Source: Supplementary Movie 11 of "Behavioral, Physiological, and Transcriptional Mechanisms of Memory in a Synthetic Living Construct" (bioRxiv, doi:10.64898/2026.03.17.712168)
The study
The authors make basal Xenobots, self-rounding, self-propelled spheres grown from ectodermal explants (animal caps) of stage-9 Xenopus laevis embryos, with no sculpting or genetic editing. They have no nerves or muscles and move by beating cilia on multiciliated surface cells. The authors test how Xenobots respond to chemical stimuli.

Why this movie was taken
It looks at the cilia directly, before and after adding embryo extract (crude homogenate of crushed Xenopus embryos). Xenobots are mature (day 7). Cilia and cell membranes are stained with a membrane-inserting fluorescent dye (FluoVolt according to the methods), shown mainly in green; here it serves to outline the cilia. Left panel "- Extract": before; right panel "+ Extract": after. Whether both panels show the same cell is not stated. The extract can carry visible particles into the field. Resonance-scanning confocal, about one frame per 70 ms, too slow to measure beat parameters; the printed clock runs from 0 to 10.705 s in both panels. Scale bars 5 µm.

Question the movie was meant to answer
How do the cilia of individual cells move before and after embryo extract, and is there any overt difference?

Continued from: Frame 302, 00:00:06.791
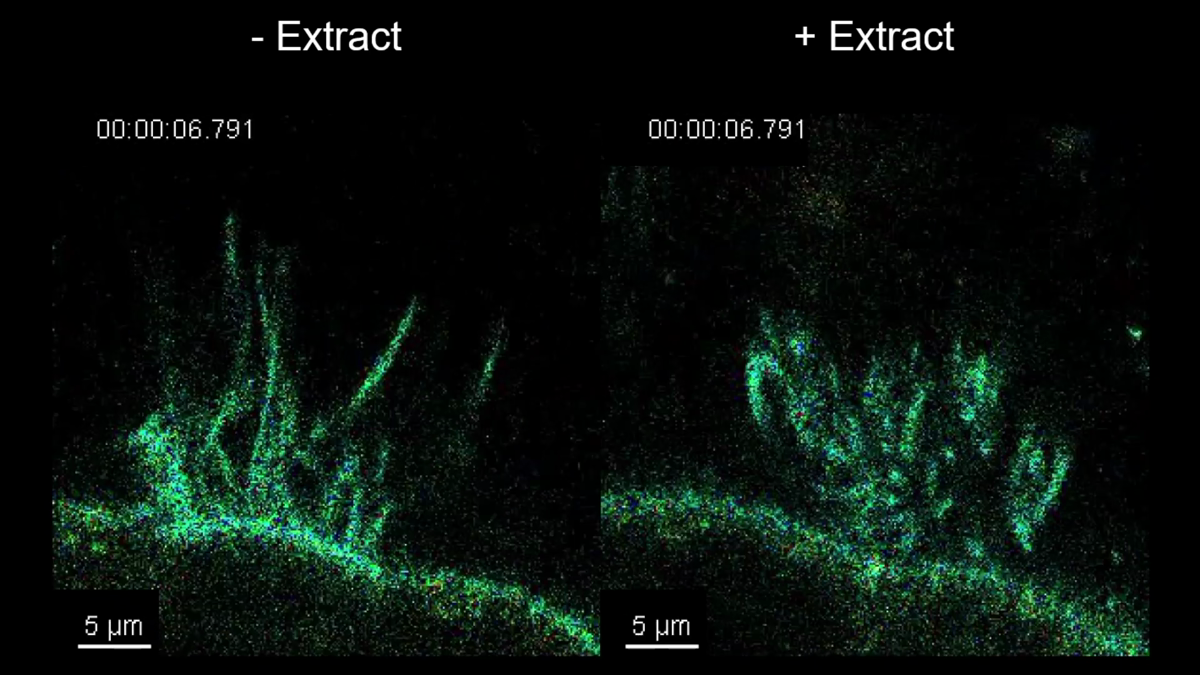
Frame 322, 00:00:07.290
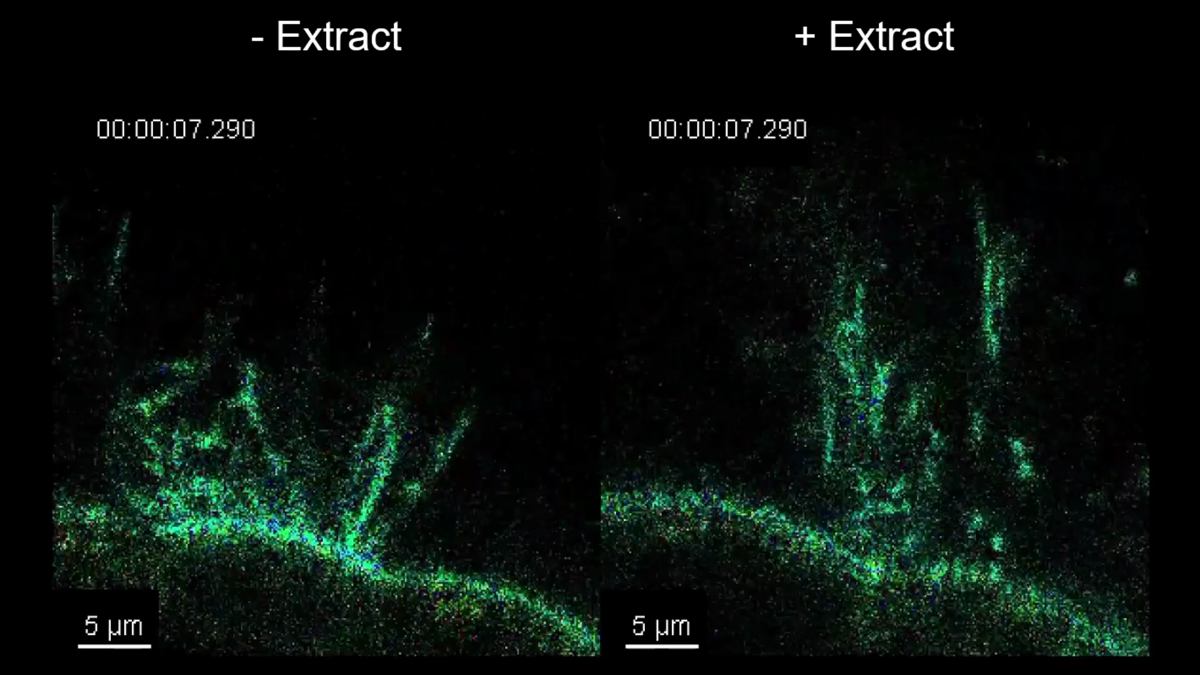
The cilia still swing through large bends in both conditions, so their dynein motors keep working in extract. Before extract, the tall mid-tuft shafts are replaced by low, arched ones. Cilia then stand on both flanks around a hooked middle, rise across much of the tuft, and finally leave one flank slanting straight up while the rest fold.

With extract, the hooked edge extends into a leaning bundle, drops into a palisade of nearly parallel shafts, then stands tall again beside neighbours curled into arches. The arches are probably cilia in recovery, so extended and curled phases coexist on one cell, as they do before extract. This edge alternates from sample to sample, so it is probably aliased and gives no beat rate. The final isolated shaft, about 25 µm up, probably has its base outside the optical section.

A 3–4 µm body, probably extract debris, passes above the tips without visible effect. Two scans are repeated, including the last, so those steps are not pauses.

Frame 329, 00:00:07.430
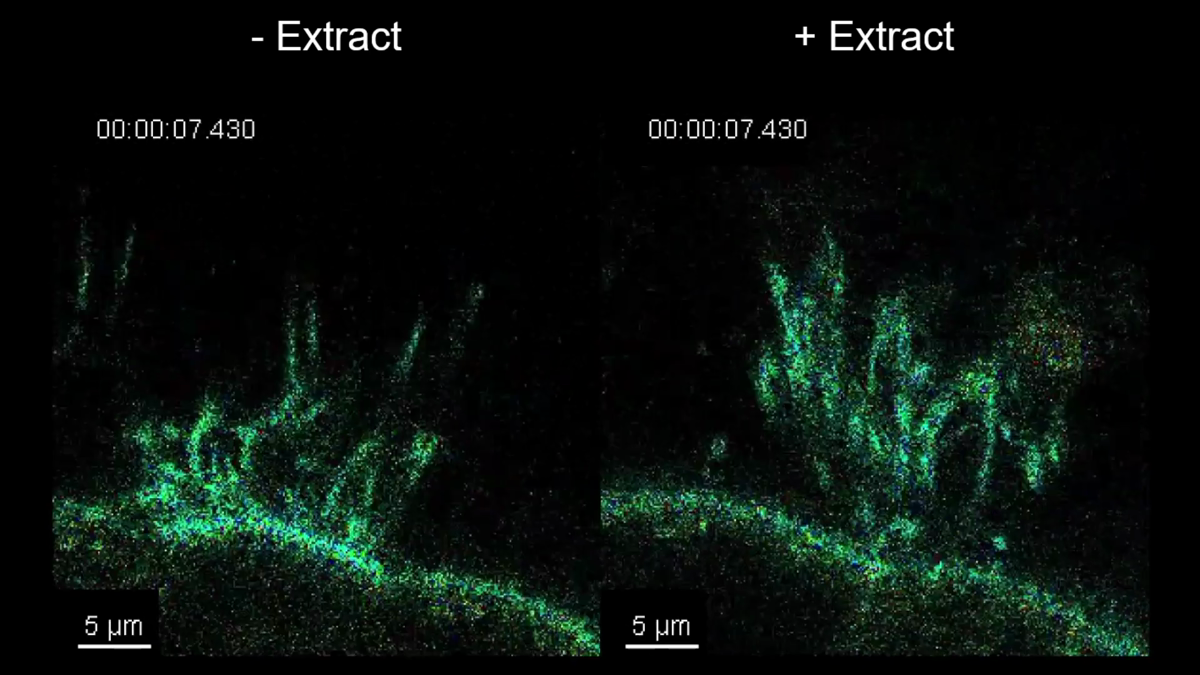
The cilia pass through three new arrangements in about 0.14 s, bending strongly in extract as well as before it. Before extract, upright shafts nearly 20 µm tall spread across much of the tuft, then most fold low around a few standing mid-tuft cilia. By now one group there leans near the membrane but stands upright farther out, so curvature differs along the shaft, as local dynein activity would produce.

With extract, a mid-height fan gives way to one shaft or tight bundle reaching about 25 µm above lower neighbours, then to splayed cilia beside a sharply arched one, probably in recovery.

A grainy body with non-ciliary emission lies beside an outer cilium, then at the base of that flank, then near the tips, about 18 µm above the surface. If it is one extract particle, the cilia or their flow probably drew it in and expelled it, though its changing size could mean different bodies or focus. The tuft shows no overt stall.

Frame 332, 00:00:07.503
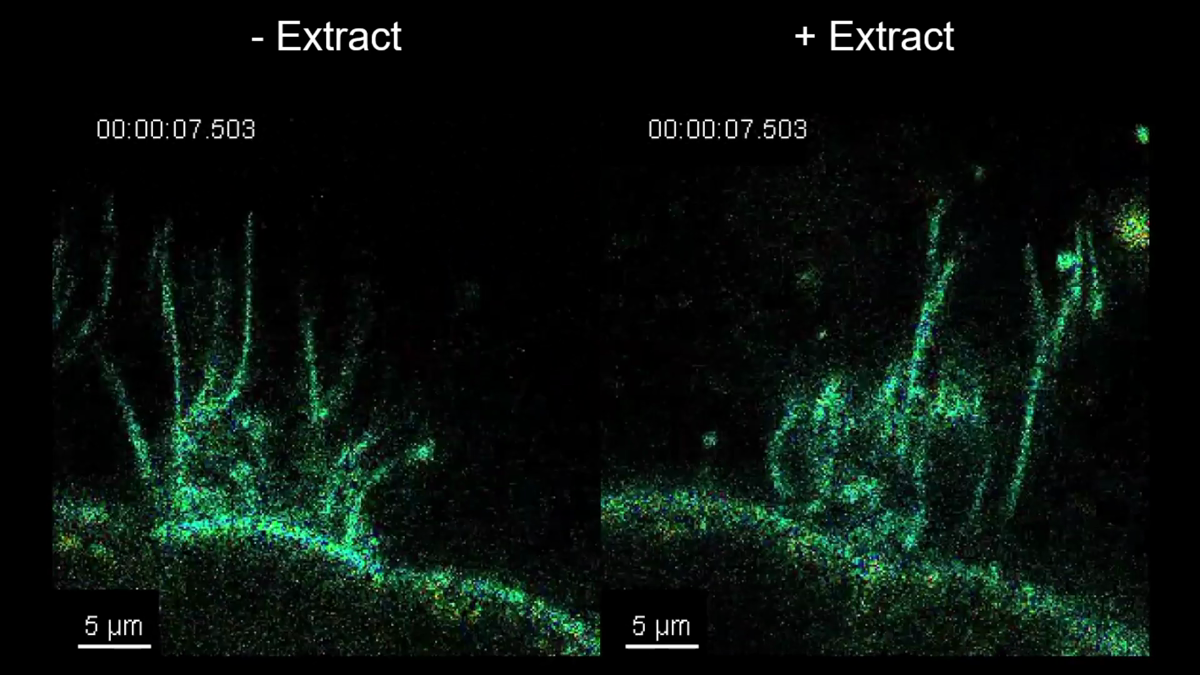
In extract, the two sides of the tuft have exchanged stages of the beat in about one scan, so the cilia still bend fast and out of phase with each other. The side that stood tall is now curled into a low dome within about 10 µm of the membrane, probably in recovery. Mid-tuft and on the formerly arched flank, long, nearly straight shafts now reach about 24 µm. They can be followed through most of that height, but both fork near their tips, so each is probably overlapping cilia rather than one very long axoneme.

Before extract, straight cilia about 20 µm tall have risen over the previously folded flank, while the opposite flank stays bent. One shaft curves near its base but is straight beyond, showing again that bending is local.

A compact 3 µm body of mixed emission lies beyond the tips; if it is the earlier grainy particle, ciliary flow carried it roughly 10 µm outward. A smaller body touches one tip without visibly deflecting the shaft.

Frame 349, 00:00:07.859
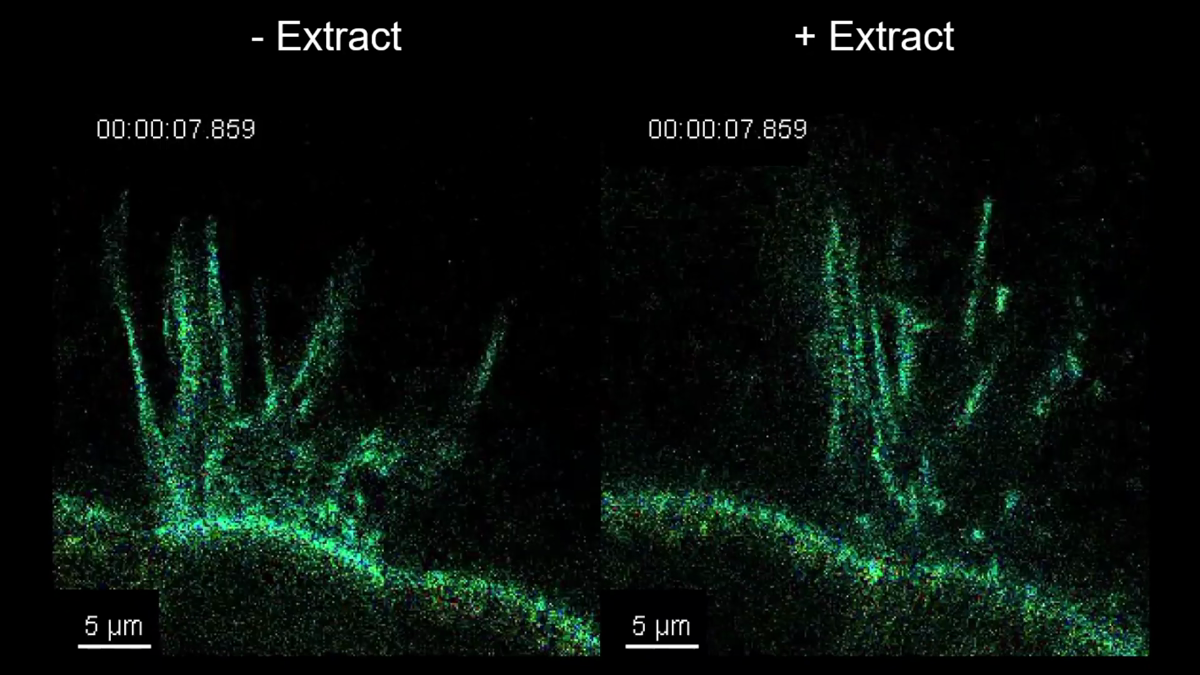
The cilia in extract still form sharp recovery-like bends and straighten again, so their dynein motors show no overt impairment. A palisade of nearly parallel shafts narrows into a peaked bundle. Many cilia then fold into hairpins about 12 to 17 µm above the membrane, their distal parts turned back down, while a flank cilium stays straight above its curved base. The next distinct scan shows arched shafts, and the one after that long, upright shafts on one side.

Before extract, looped, folded cilia give way to shafts leaning apart on both flanks, fold mostly low again, and then form a tall fan beside a hooked flank. Some reach about 22 µm, so very tall shafts are not peculiar to extract.

A grainy body lies among the shafts in extract, and later a sharp oval one, about 5 by 6 µm, sits just beyond the straight cilium's tip before leaving view. Both are probably yolk or debris moved by ciliary flow, with no visible stall. One scan is repeated under a new clock reading, so it is not a pause.

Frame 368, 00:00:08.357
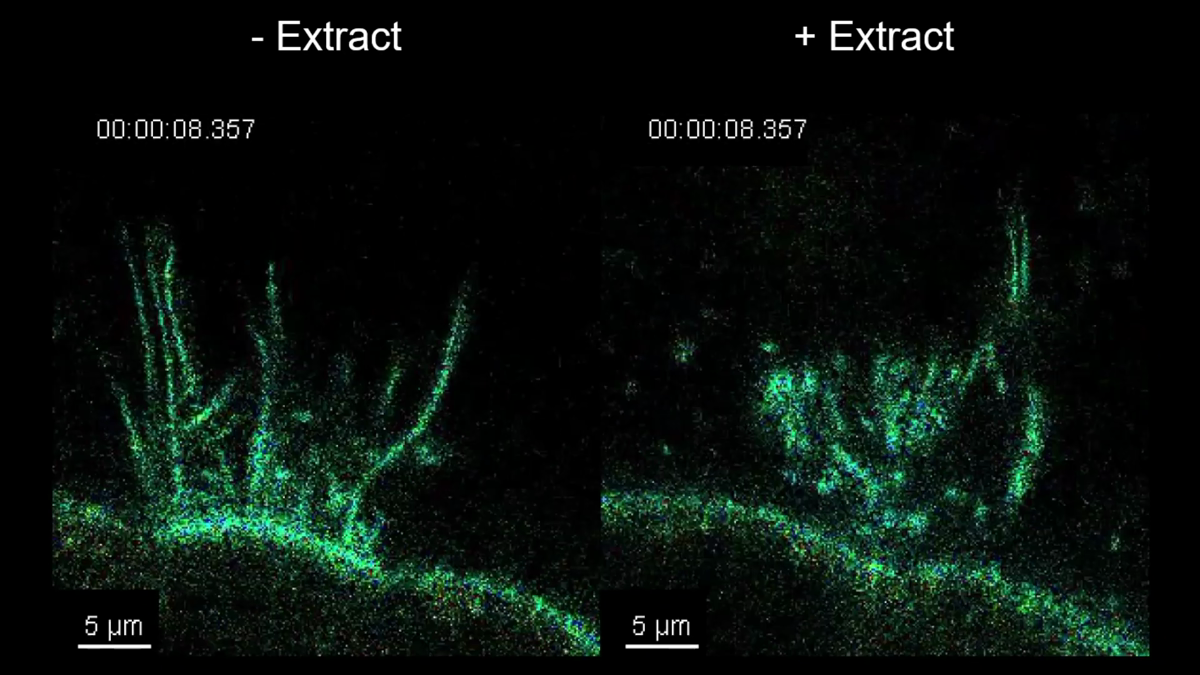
The two flanks of the tuft in extract again occupy different stages of the beat, so beating there remains active and spread in phase. One flank stands tall, curls into a dense dome, leans outward, curls, stands about 25 µm tall and is now curled again within about 12 µm of the membrane. In several of these curled scans, probably recovery, the opposite flank carries long, nearly straight shafts. The match is not strict: once both flanks were extended around arched middle cilia. Over the recording so far the heights of the two flanks do not consistently oppose each other, so these exchanges are not evidence of a fixed phase offset across the cell. The first flank's alternation is the more regular feature, but its rate remains aliased.

Before extract, low, looped cilia likewise alternate with shafts nearly 20 µm tall. One flank cilium, traceable almost from base to tip, is S-shaped, as opposing dynein-driven bends along a single axoneme would produce.

A grainy body, probably extract debris, appears about 9 µm closer to the tips one scan later, then vanishes; if it is one body, ciliary flow probably drew it inward. The 8.000 s scan is a repeat. Motility still shows no overt impairment.

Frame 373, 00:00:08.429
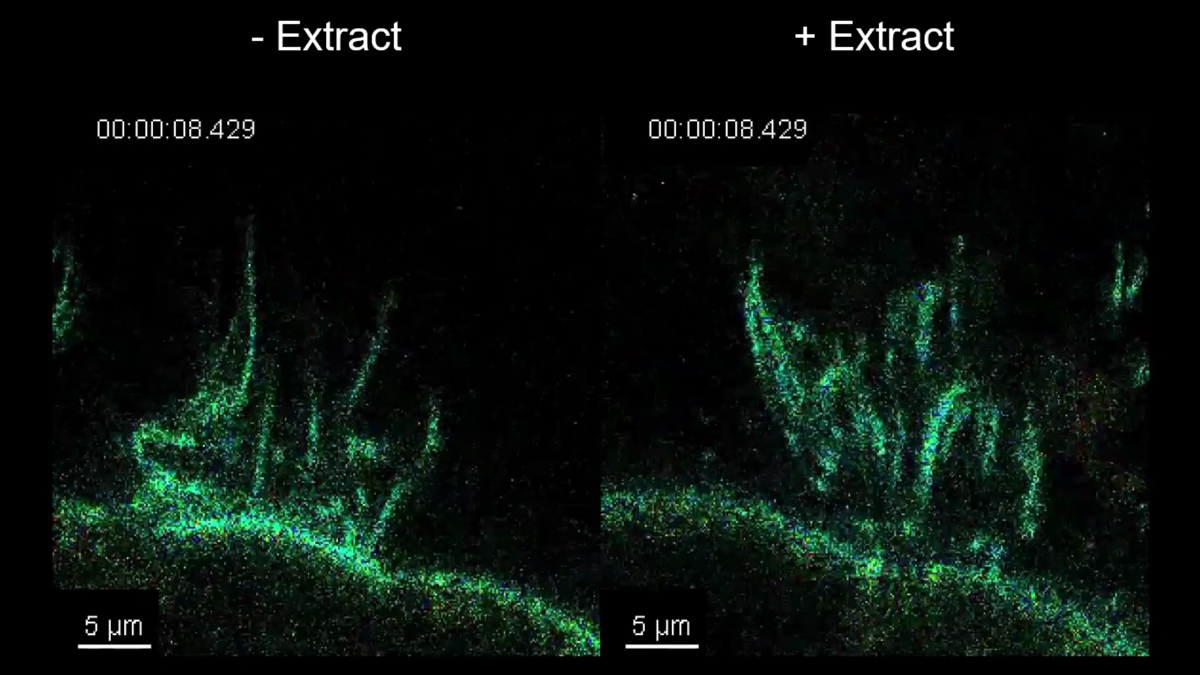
The flanks of the tuft in extract have exchanged stages of the beat again, this time through an intermediate posture, so phase still differs across the cell, though not in a fixed opposition. The curled flank first partly unfolds into arched shafts while straight cilia, up to about 22 µm tall, stand mid-tuft and on the opposite flank. It then leans outward as a bundle nearly 20 µm tall, while a mid-tuft shaft or tight bundle hooks over about 12 µm above the membrane, probably in recovery, and the opposite flank shows only lower segments.

Before extract, the three tall flank shafts fold low. Next, that flank shows a sharp doubling-back about 6 µm above the membrane, seemingly continuous with an upright length reaching 21 µm. This could be strong local bending by dynein, or two overlapping cilia.

Both changes occur under one clock reading, so the printed time can hold while the cilia move, and per-scan speeds remain approximate. A diffuse body of non-ciliary emission, probably debris, lies beside the tuft in extract without evident stalling.

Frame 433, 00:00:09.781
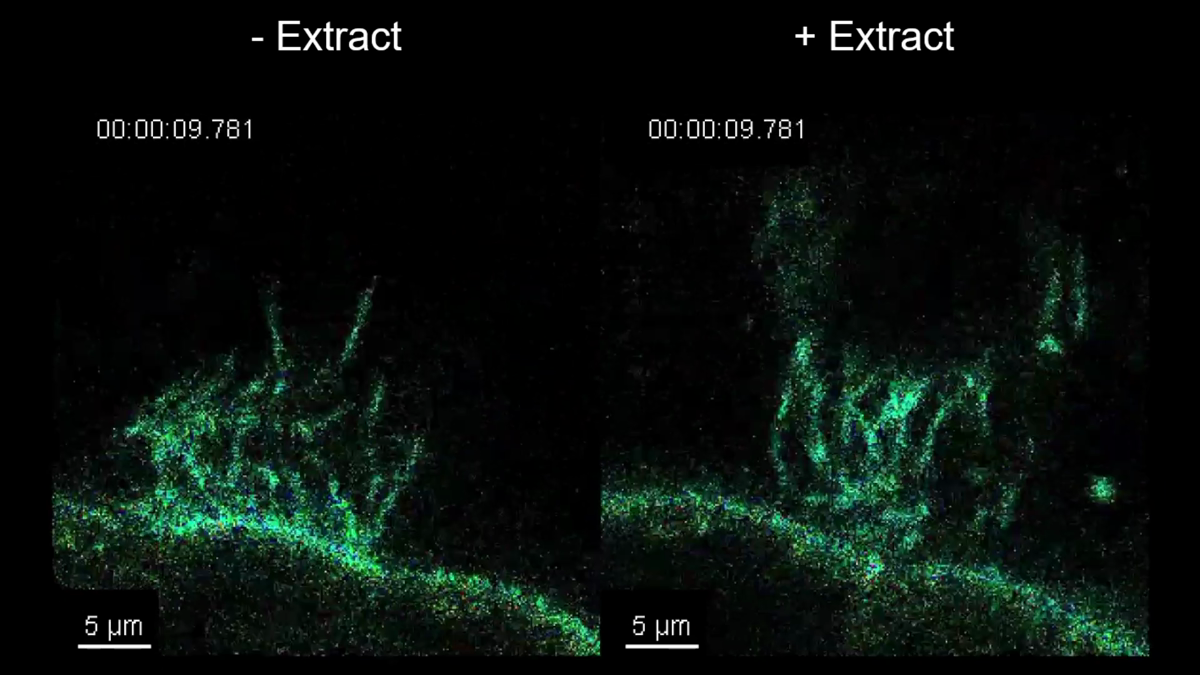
The cilia keep bending and straightening throughout this 1.35 s, so extract still causes no overt failure of their dynein motors. In extract, one flank of the tuft is curled low at about 8.64 and 9.35 s while the other carries straight shafts, as in earlier exchanges. At 9.07 s, however, tall shafts up to about 25 µm stand across most of the tuft, one flank cilium hooked only near its tip. The flanks are therefore not locked in strict alternation, and any metachronal order is loose or undersampled. Now mid-tuft cilia arch over at about 13 µm, probably in recovery, beside upright flank shafts.

Before extract, the tuft likewise passes through spread fans and folded states, ending mostly folded, with two distal segments reaching 16–20 µm.

Large grainy bodies at least 5 µm across, with mixed emission like yolk or debris, pass beside the tuft at 8.57 s and again from 9.57 s. The second rises past the tips and is gone about 0.2 s later, probably carried by ciliary flow, without visible stalling. The haze above one flank could be out-of-focus cilia or debris.

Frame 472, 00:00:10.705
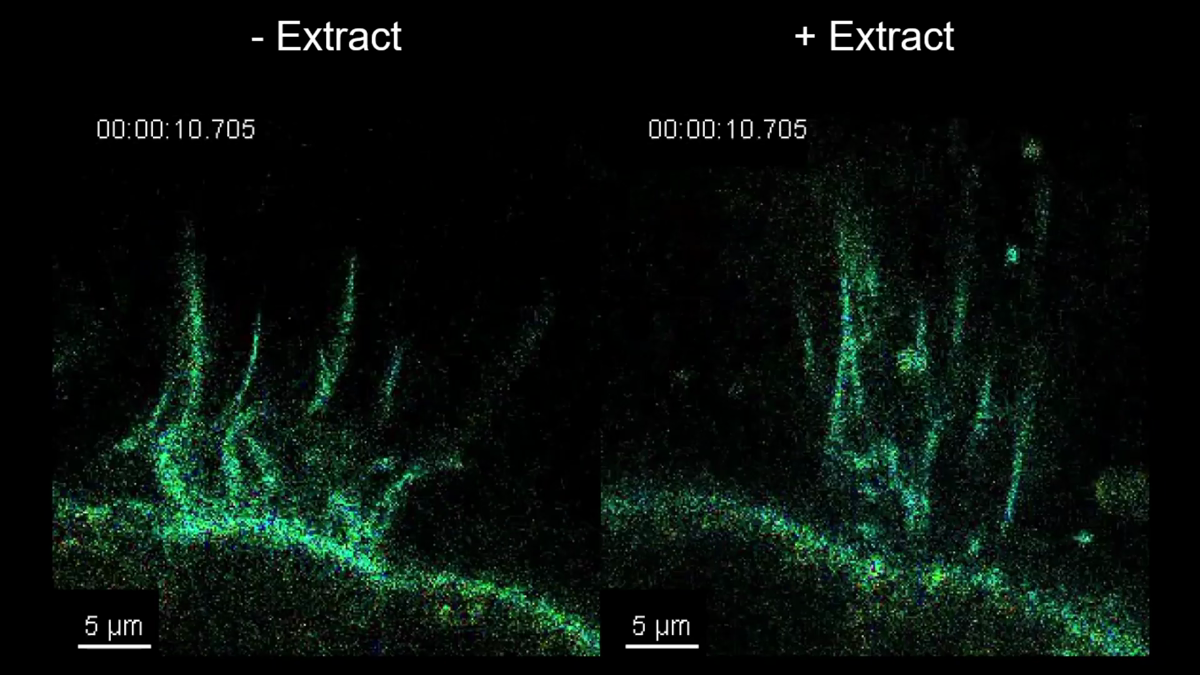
The cilia are still switching between extended and curled shapes up to the last new scan, shown at 10.35 s, so dynein-driven bending goes on as long as there are new images, in extract as before it. With extract, one flank curls into a tight loop at about 10.0 s while parallel, slanted shafts stand over 20 µm tall across much of the rest. In the next scan that flank stands tall and leans outward. In the last new scan, shafts over 20 µm tall stand on the opposite flank, while the first flank and the middle are shorter.

Before extract, the tuft likewise alternates between folded, looped states and fans. In its last new scan one flank carries a shaft about 20 µm tall, mid-tuft cilia curve strongly near their bases, and the other flank slants outward.

From 10.42 s both panels show the recording's opening scans again, with the same cilia, particles and background noise under later clock readings. The postures seen there are not new movement and say nothing about how the cilia end.

Overall, these tufts show no overt difference in motility. Subtler changes in beat frequency, stroke shape or coordination could still alter swimming, but this sampling cannot test them, and the tufts may belong to different cells.

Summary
Multiciliated cells on the Xenobot's surface move it by bending tufts of cilia. In motile cilia generally, dynein slides microtubule doublets, giving a fast power stroke and a curled recovery stroke. Until the last new scan (shown at 10.35 s) the stained apical membrane stayed in place in both conditions, while the tufts changed shape so much that one scan did not predict the next. Before extract, single scans caught the tuft with upright cilia (0 s), mostly folded (2.947 s) and as a fan up to about 22 µm tall (7.859 s). With extract, bundles about 25 µm tall (2.8 s) alternated with hooked or arched shafts (about 6.72–6.79 s). In both tufts, extended and bent cilia coexisted, so neighbours occupied different stages of the beat. In extract, one flank and the middle of the tuft curled and rose regularly, while the opposite flank did not follow in any fixed relation. Particles, probably yolk or debris, passed near or among the cilia without visibly stalling them and were probably carried by ciliary flow. After 10.35 s the images repeat the opening scans.

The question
The cilia of both tufts moved throughout, bending strongly and straightening again, and I see no overt loss or slowing of motility after extract. The clearest evidence is the complete change of posture at almost every new scan in both conditions. The tufts do differ in reach: 90% of the ciliary signal lay within about 12.5 µm of the membrane before extract and about 17 µm with extract (medians over 150 scans each). This gap is as large in the first half as in the second, and the apical outline also differs, so another cell or section plane is a likelier cause than a response. The movie answers the question only partly. It rules out obvious arrest or loss of cilia in the tuft recorded with extract. It cannot test beat frequency, stroke direction, waveform or coordination: embryonic Xenopus cilia beat at about 20–30 Hz [PMC7616087], so one or two whole beats fit between scans. Only one field per condition is shown, and the moment of addition is not recorded.

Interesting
1. *A regular rhythm in part of one tuft.* In extract, one flank and the middle of the tuft curl and stand with an apparent period of about 0.17 s, kept up through the recording. The opposite flank lacks this rhythm, and before extract it is weak at best. The period is probably an alias of faster beating. At one height the timing shifts by roughly 75° over about 5 µm, which could be metachronal coupling or simply each shaft sweeping sideways. I am confident of the rhythm, not of its cause or of any link to extract; high-speed imaging of the same cell before and after extract would test it.

2. *Long cilia.* One shaft before extract is traceable for about 20 µm at 7.859 s. Embryonic epidermal cilia average 14.5 µm [PMC7616087], and cilia in the study's recording before ATP reach only about 12–14 µm above the cell. Length may vary between Xenobots or cells. Confidence is moderate to low, since overlapping cilia could mimic one; measure acetylated-tubulin-stained cilia in Xenobots and age-matched tadpoles.

3. *Brighter ciliated membrane.* Before extract, the apical membrane beneath the tuft is about 1.6–2.1 times as bright as the adjoining membrane, but only about 1.05–1.15 times with extract. Crowded ciliary bases or microvilli probably add dyed membrane; section plane, voltage, focus or bleaching could contribute. I am fairly sure of the contrast, not its cause. Combine a voltage-insensitive membrane dye with actin staining.

